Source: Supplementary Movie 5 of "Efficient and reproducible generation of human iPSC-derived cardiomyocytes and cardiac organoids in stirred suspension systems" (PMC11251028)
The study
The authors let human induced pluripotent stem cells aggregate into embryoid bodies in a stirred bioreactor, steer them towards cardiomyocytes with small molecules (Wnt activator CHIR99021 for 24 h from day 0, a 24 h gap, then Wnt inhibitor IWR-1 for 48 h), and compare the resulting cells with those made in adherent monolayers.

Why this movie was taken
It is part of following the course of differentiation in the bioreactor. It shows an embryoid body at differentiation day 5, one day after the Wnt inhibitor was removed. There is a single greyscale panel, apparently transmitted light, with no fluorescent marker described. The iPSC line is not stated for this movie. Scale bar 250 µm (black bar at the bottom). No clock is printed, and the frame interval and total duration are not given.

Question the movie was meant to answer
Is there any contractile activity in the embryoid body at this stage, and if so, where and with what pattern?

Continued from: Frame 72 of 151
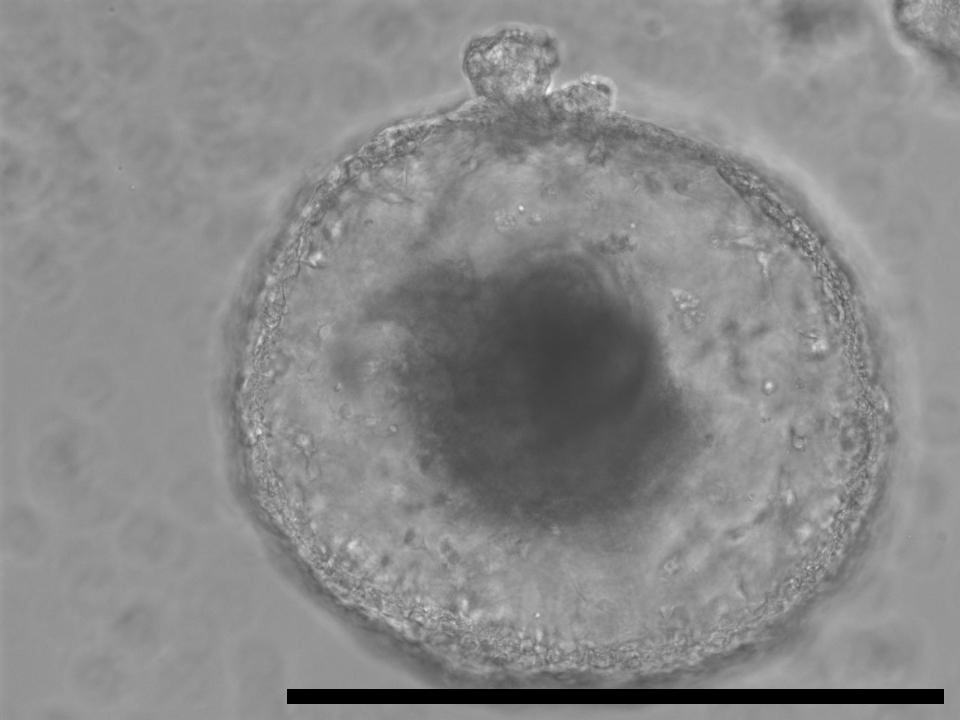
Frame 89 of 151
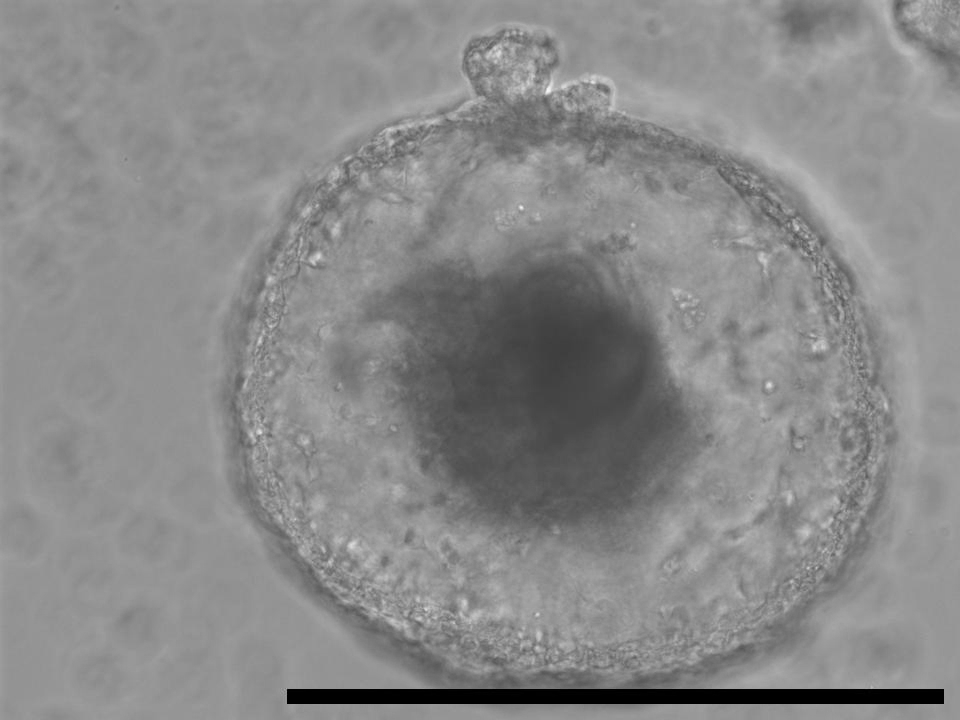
The embryoid body twitches a fourth time, on schedule. It holds its resting shape to about frame 87, deforms at frame 88 and is near its peak at frame 89, about 28 frames after the third twitch. The rim flanks slide away from the bud pole, the cell clump and bud-facing side of the dense mass move toward it, and the buds swing sideways. Tissue converges most clearly in the outer zone of the flank opposite the clump, so part of the active shortening probably lies in or near that wall.

The neighbouring aggregate at the field edge moved on its own around frame 75, while this embryoid body was still. A shared knock or current would have moved both, so each probably carries its own pacemaker. Here a few early cardiomyocytes likely set the pace and gap junctions carry it to followers; passive tissue, possibly including the dense mass, may simply be dragged.

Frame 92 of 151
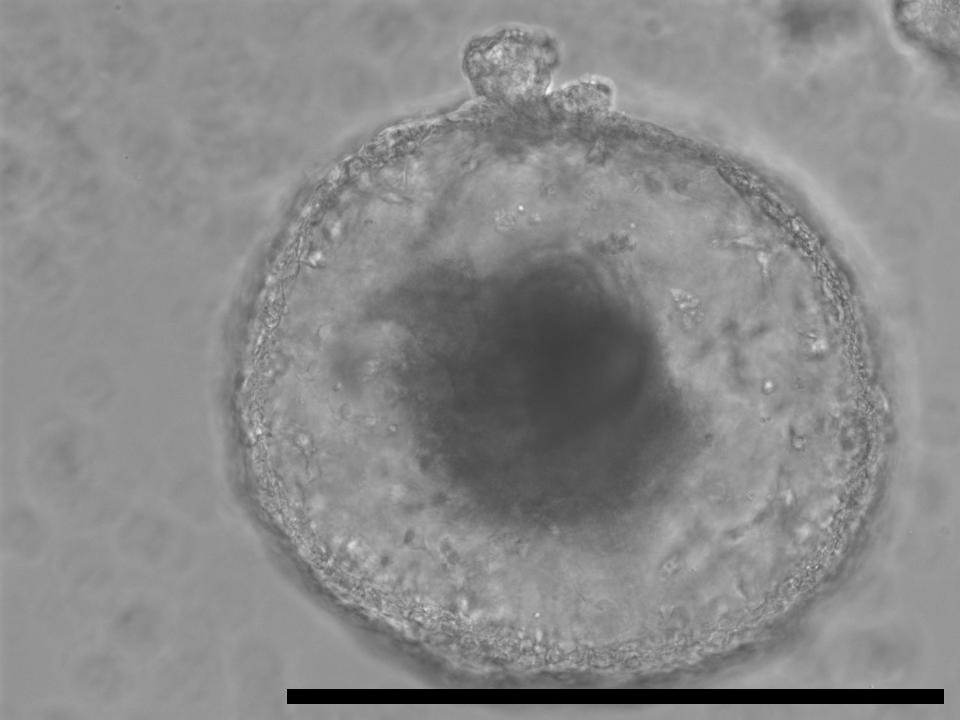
The embryoid body relaxes from its fourth twitch. It is still near full contraction at frame 90; by frame 92 the opposed movement of the cell clump and the neighbouring rim has almost gone, while the interior and the lower flanks, away from the buds, remain shifted together toward the side opposite the clump. The fast unwinding and slower return repeat the sequence after frame 61.

Contracting cells are probably clearing calcium and releasing crossbridges within about three frames, with slower recoil of the surrounding tissue. The regions do not all peak together: the flank away from the buds and loose cells in the interior reach their largest shift about two frames after the rim beside the clump. That could be delayed activation, or passive tissue following late. The frame spacing is too coarse to trace a conduction wave, so I would not read a direction of spread from it.

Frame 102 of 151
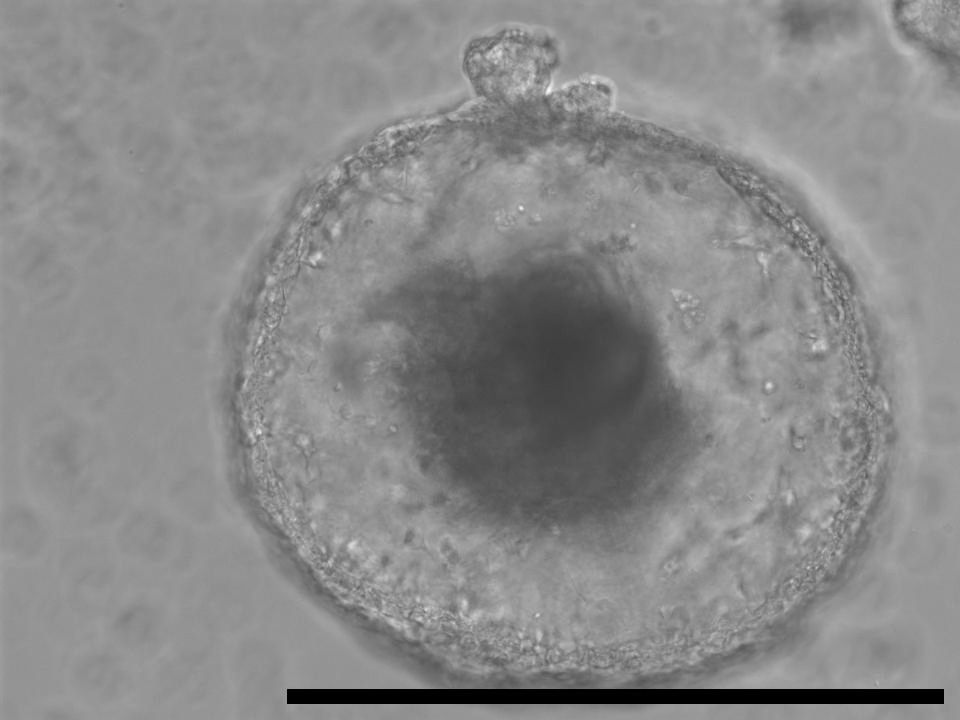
The embryoid body finishes relaxing by about frame 96 and then rests to frame 102. The last shift of the interior toward the flank opposite the cell clump drains away over a few frames, and the rim, clump, dense mass and buds settle back to the positions they held before the twitch.

The contractile cells are probably between spontaneous depolarisations, with cytosolic calcium low. Return to the same shape after four twitches shows that each contraction is elastic and leaves no lasting deformation. At the established spacing of about 27–28 frames no beat is due yet, so this quiet is the expected resting phase of the cycle.

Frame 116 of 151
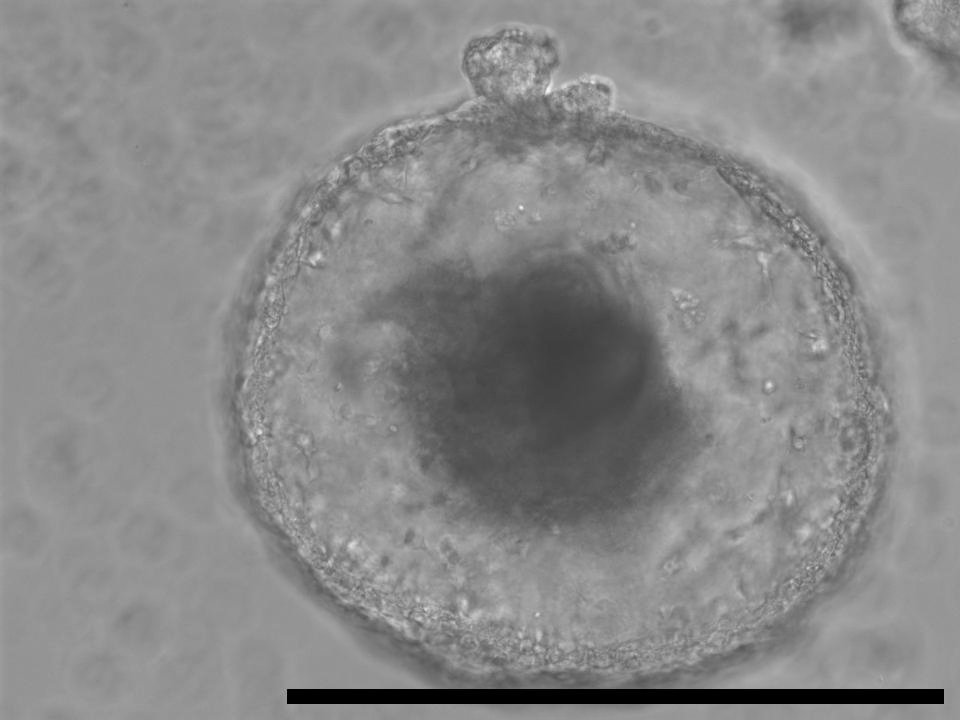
The embryoid body beats a fifth time, as its rhythm predicts. It rests to about frame 113, starts to deform at frames 114–115 and is near peak at frame 116, with an interval of about 27 frames. The same parts move in the same directions and to the same extent: rim beside the cell clump away from the bud pole, clump and bud-facing side of the dense mass toward it, buds toward the opposite flank, whose rim is drawn inward.

Five similar beats at nearly equal intervals make a stable pacemaker the likeliest cause. Constant amplitude suggests that the same set of early cardiomyocytes fires each time, as expected if gap junctions couple them. The neighbouring aggregate also moves now, peaking about two frames earlier. Its movements are about 39–40 frames apart, so the overlap is a coincidence of two separate rhythms, not a common trigger.

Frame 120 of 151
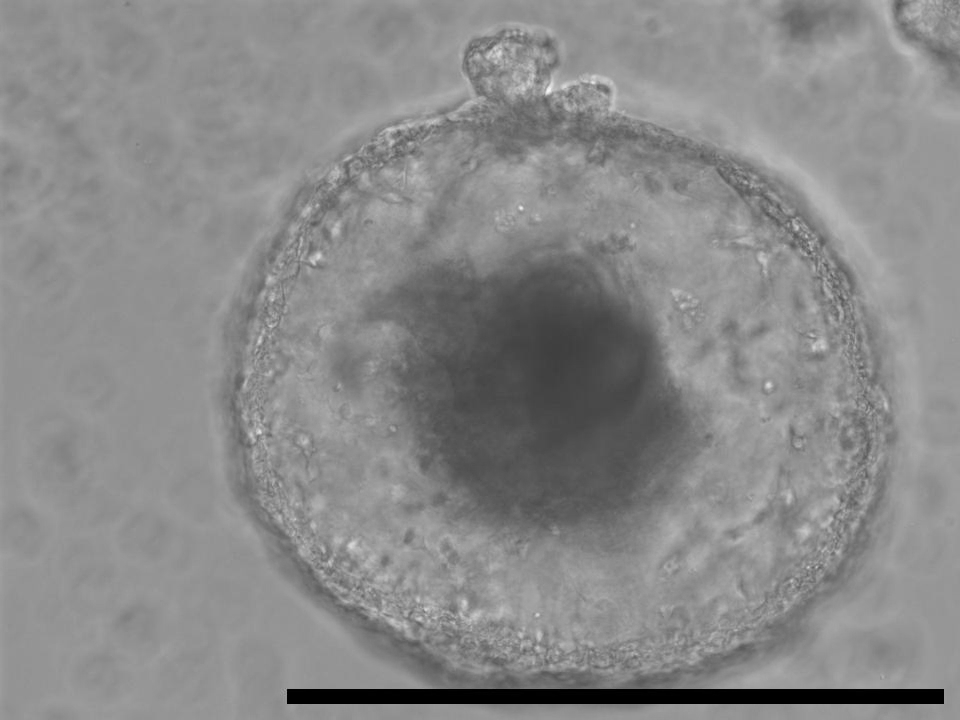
The embryoid body completes the fifth beat and relaxes. Contraction is still near its peak at frame 117, halves by frame 118 and the opposed movement of clump and rim is gone by frame 119. A small shared shift of the interior and flanks toward the side opposite the clump remains at frame 120.

Calcium is probably falling and crossbridges releasing in the contracting cells, with slower recoil of the tissue they pulled. The fall takes about three frames, as after the earlier beats, so relaxation is as reproducible as contraction. That steadiness argues for an organised excitation–contraction cycle in a coupled group, not sporadic firing of single cells. It does not show how many cells are contractile, because non-muscle neighbours joined to them would move too.

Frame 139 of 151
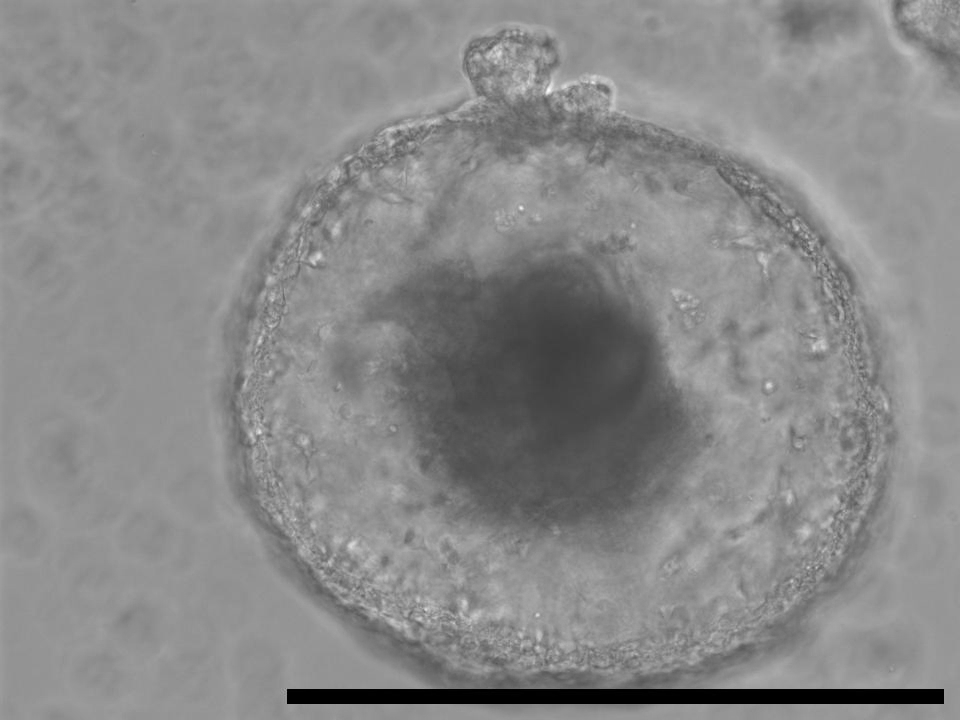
The embryoid body finishes recoiling by about frame 122 and then rests through frame 139. The rim, buds, cell clump and dense mass keep their relative positions; only slight shifts shared by the whole body remain.

This is the quiet part of the cycle, when the contractile cells are probably repolarised and pacemaker currents are slowly carrying them toward threshold. No extra or early beat interrupts it, so there is no sign of a second, competing pacemaker inside this embryoid body. With the last peak near frame 116, the next would fall at about frame 144.

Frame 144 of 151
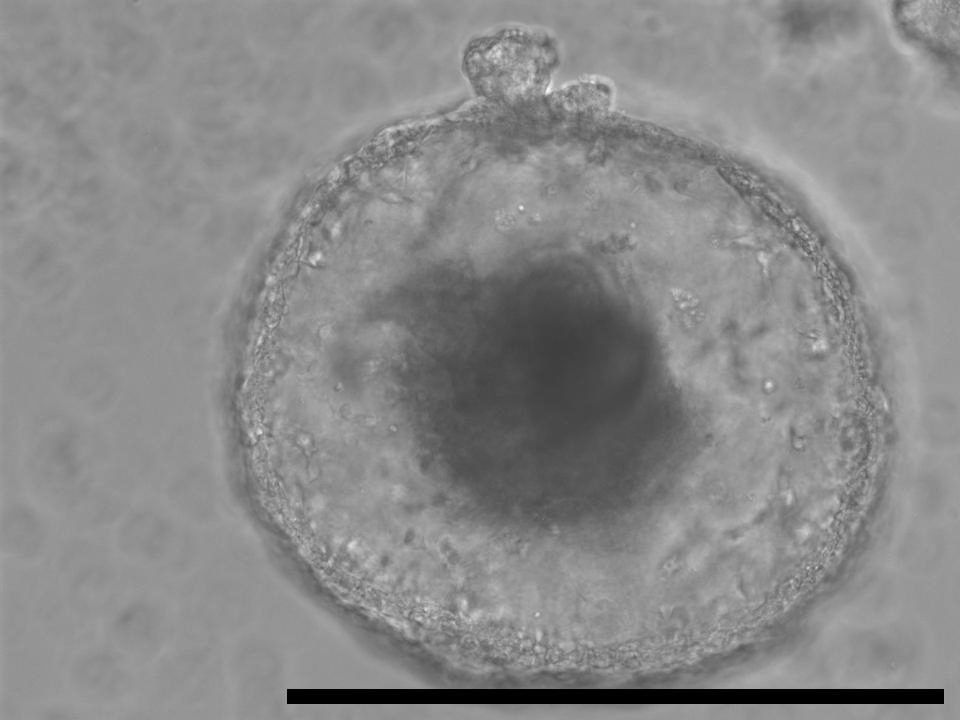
The embryoid body beats a sixth time, at the predicted moment. It rests to frame 142, starts to deform at frame 143 and is near peak at frame 144, about 28 frames after the fifth beat. The rim on the clump side again slides away from the bud pole, the cell clump and the bud-facing side of the dense mass move toward it, and the buds swing toward the opposite flank.

The five intervals all lie between about 27 and 28 frames, so this early tissue already has a steady pacemaker, probably a small group of cells with spontaneous depolarisation or calcium release fast enough to lead the rest. The same deformation each time suggests that excitation reaches the same followers by gap junctions. Mechanical pull through cell contacts then moves the whole body, including parts that may not be cardiac.

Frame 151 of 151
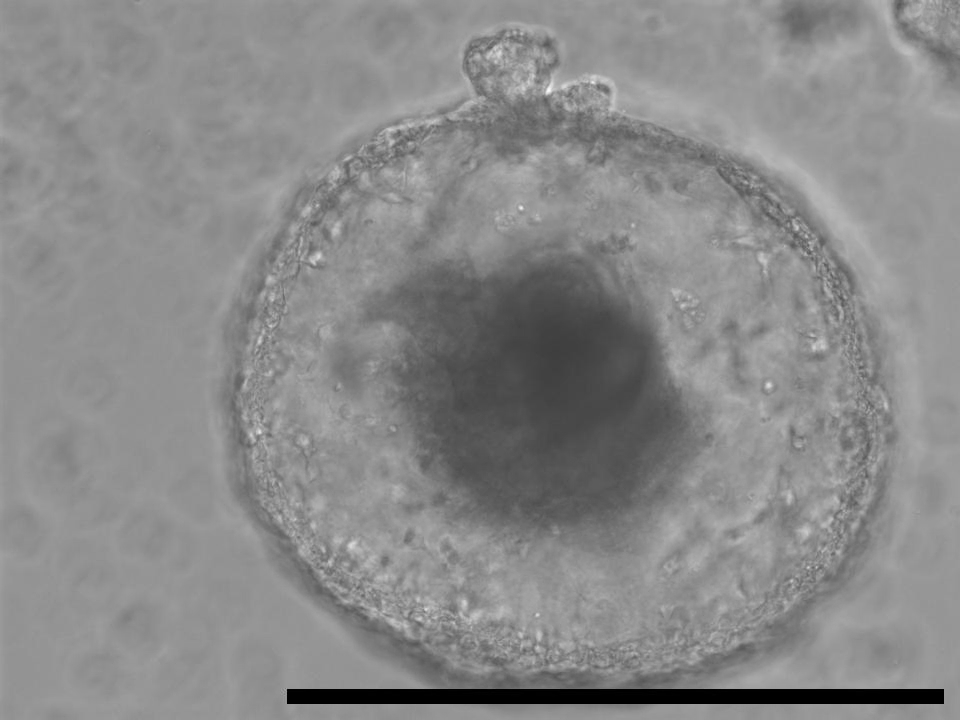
The embryoid body relaxes from its sixth beat and ends the movie close to rest. The opposed movement of rim and cell clump has halved by frame 145 and is gone by 146, and the small shared shift of the body fades over the remaining frames. The neighbouring aggregate starts to move again around frames 149–151, while this one is quiet, in keeping with its own slower rhythm.

Overall, the tissue contracts regularly, about every 27.5 frames, and the movement reaches the rim, buds, interior and dense mass. Each beat lasts about a quarter to a third of the cycle and moves cells by only 0.1–0.3 µm, as expected if the contractile machinery is young or only part of the wall is muscle. Early cardiomyocytes are the likely source, but they are not labelled. Calcium imaging with a sarcomere marker would show which cells start the beat and which are pulled.

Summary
The embryoid body is a ball of iPSC progeny about 240 µm across, with a cell-dense rim, a paler interior and a dense mass near the middle. Its cells have been through Wnt activation, which induces mesoderm, and Wnt inhibition, which favours cardiac fate. In early cardiomyocytes generally, spontaneous depolarisation and calcium release drive sarcomere shortening, and gap junctions spread the beat.

The tissue beats six times, with peaks near frames 7, 34, 61, 89, 116 and 144. Intervals are 27–28 frames and the amplitude is nearly constant. In each beat the rim beside the loose cell clump slides away from the bud pole, the clump and the bud-facing side of the dense mass move toward it, the buds swing toward the opposite flank, and that flank is drawn inward. Opposed movement rises over about two frames and unwinds over about three; the whole body settles over a few more, then rests. Displacements are only 0.1–0.3 µm. Small shifts near frames 16–25 are shared by the whole body and are not contraction. Without a frame interval, none of this converts to a rate in seconds.

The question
Yes, the embryoid body is contractile at day 5. The pattern is regular, slow relative to its own twitch duration, and body-wide: the rim, buds, interior and dense mass all move, in different directions, and recoil to the same resting shape. Tissue converges most clearly in the outer zone of the flank opposite the cell clump, so part of the active shortening probably lies in or near that wall. The movie does not settle which cells contract and which are dragged, and no conduction wave is resolved. Overall size in projection hardly changes, so the beat shears and bends the body more than it squeezes it. Cardiomyocyte identity is inferred from the rhythm and the protocol. The timing is early but plausible: in a similar stirred culture, troponin T and MYH6 transcripts rose from day 5 and embryoid bodies contracted from days 6–7 (PMC4264033).

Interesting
A second aggregate, cut off at the field edge, also moves rhythmically, but about every 39–40 frames. Its peaks near frames 35, 75 and 114 drift in and out of step with this embryoid body. Each probably carries its own pacemaker, and a shared vibration cannot explain both. I am fairly sure of the different timing, less sure that the neighbour is also cardiac. Calcium imaging of many embryoid bodies in one dish would test it.

The rhythm is already steady, with intervals varying by only about half a frame around the mean. In mouse embryos, asynchronous calcium oscillations in single cells precede coordinated beating (PMC5059139); this tissue seems to be past that stage. Calcium imaging on days 3–5 could catch the change, and a gap-junction blocker would test whether coupling keeps the cells together.

The embryoid body may be hollow, with loose cells and strands crossing a pale interior. A thin muscular wall around a cavity could bend and shear as seen here. I am moderately sure of the pale zone but not of a lumen. Optical sections with cardiac troponin T, laminin and F-actin stains would show whether the wall or the dense mass holds the muscle.

